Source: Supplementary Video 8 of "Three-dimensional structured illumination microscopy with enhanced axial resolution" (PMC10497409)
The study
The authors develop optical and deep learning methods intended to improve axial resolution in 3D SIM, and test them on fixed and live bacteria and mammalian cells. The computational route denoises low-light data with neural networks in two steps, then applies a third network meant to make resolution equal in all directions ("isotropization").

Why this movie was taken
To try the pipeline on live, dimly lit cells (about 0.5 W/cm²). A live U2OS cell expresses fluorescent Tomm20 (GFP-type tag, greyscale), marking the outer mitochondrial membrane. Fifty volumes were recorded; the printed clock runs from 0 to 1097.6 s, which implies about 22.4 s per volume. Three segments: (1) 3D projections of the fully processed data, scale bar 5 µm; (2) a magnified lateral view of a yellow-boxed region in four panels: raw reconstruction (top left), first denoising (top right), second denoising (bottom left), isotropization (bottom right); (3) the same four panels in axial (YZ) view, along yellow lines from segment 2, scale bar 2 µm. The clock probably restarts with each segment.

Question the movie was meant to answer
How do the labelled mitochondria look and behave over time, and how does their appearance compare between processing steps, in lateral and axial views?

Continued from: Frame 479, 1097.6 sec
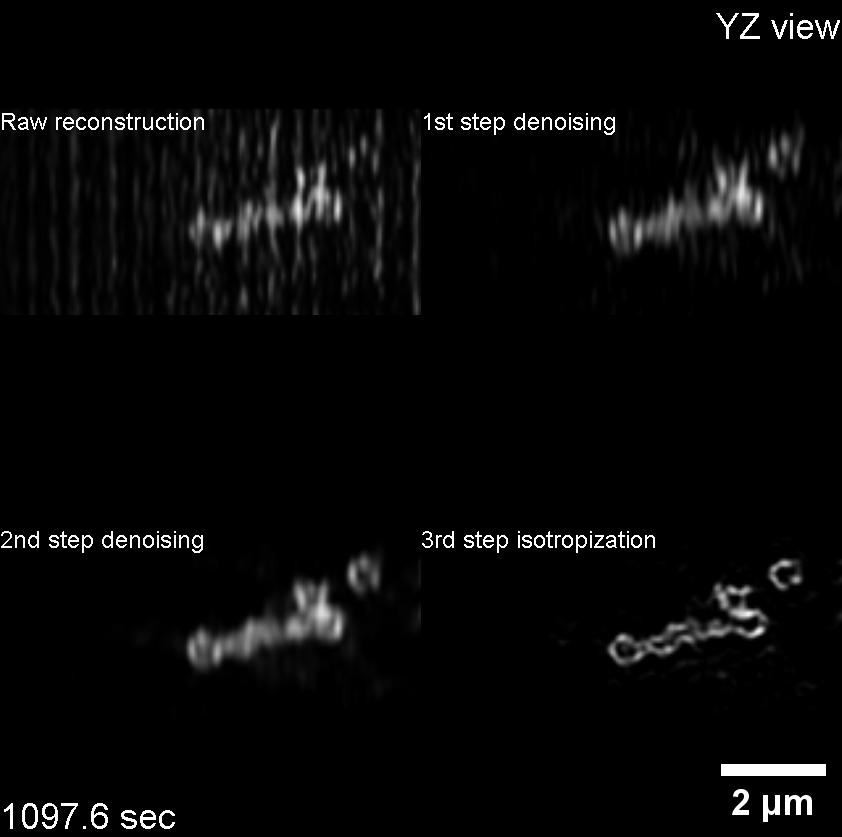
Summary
Mitochondria in this U2OS cell form a dense collar around an unlabelled nuclear region, with scattered ones in the thin periphery. Tagged Tomm20 marks their outer membrane, so they appear as hollow spheres and rods. The population is already fragmented at 0.0 s and still mostly short at 1097.6 s, without general swelling: isolated mitochondria stay about 0.55 µm wide. Near 492.8 s the turning view shows a slab about 4 µm thick, with most mitochondria near one flat face, probably the cell base, and few above the nucleus. The collar's narrowing and reopening is rotation, ending with a view from the opposite side.

Within this stable layout, single mitochondria bend, extend, retract and change partners, probably through motors and jostling. Over the nucleus, thin tubules a few micrometres long grow and withdraw between about 829 and 1053 s; one lasts to the end. One mitochondrion probably runs about 4 µm in one volume (672.0–694.4 s), continues outward until 716.8 s and then stops. In the magnified field, contacts open within one volume (134.4–156.8 s), whereas an armed rod keeps its Y-junction from 694.4 to at least 1075.2 s. Neither fission nor fusion is established.

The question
Partly answered. The movie clearly shows short, hollow, motile mitochondria whose overall layout lasts 18 minutes. It leaves individual fission and fusion unresolved, because volumes are 22.4 s apart, the view turns and the axial section loses organelles. Fast runs can be followed only roughly, and moving organelles look smeared.

Laterally (761.6 s), raw data already show hollow outlines through stripes and noise; denoising cleans them and isotropization sharpens them. Nearly edge-on (336.0 s), outlines blur until isotropization. The axial view (1097.6 s) changes most, from streaks to smooth bodies to thin rings. Accuracy is less certain: without an independent reference, fine waists and ring gaps may be predicted, and a bright body at 336.0 s appears only after isotropization.

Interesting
The population is fragmented from the start yet does not fragment further. A fixed U2OS region in the same study shows longer, linked tubules, and a live cell flagged there for phototoxicity has round, ring-like mitochondria where a tubule lay 406.8 s earlier; nothing as general happens here. This could be a steady balance of fission and fusion, or prior stress or Tomm20 overexpression. The state is clear, its cause unknown. Comparing low-expressing and dye-labelled cells, before and after DRP1 inhibition, would test this.

Some tubules extend and retract quickly, as KIF5B-driven tubules do in other mammalian cells (PMC7478960). I am fairly confident of the thin tips over the nucleus, seen growing and shrinking while the view was nearly face-on. I am less sure of a tubule about 3.5 µm long at 1075.2 s that is a short stump at 1097.6 s: two short bodies remain near its outer end, so it may have broken rather than recoiled. Faster fixed-view imaging with labelled microtubules and KIF5B depletion would help.

The Y-junction outlasts many neighbouring contacts, suggesting continuous membrane at branches and only touching elsewhere. I am moderately confident that it persists, less that its membrane is continuous. Photoactivating matrix GFP in one arm would test whether the matrix is shared; correlative electron microscopy could show the membranes.

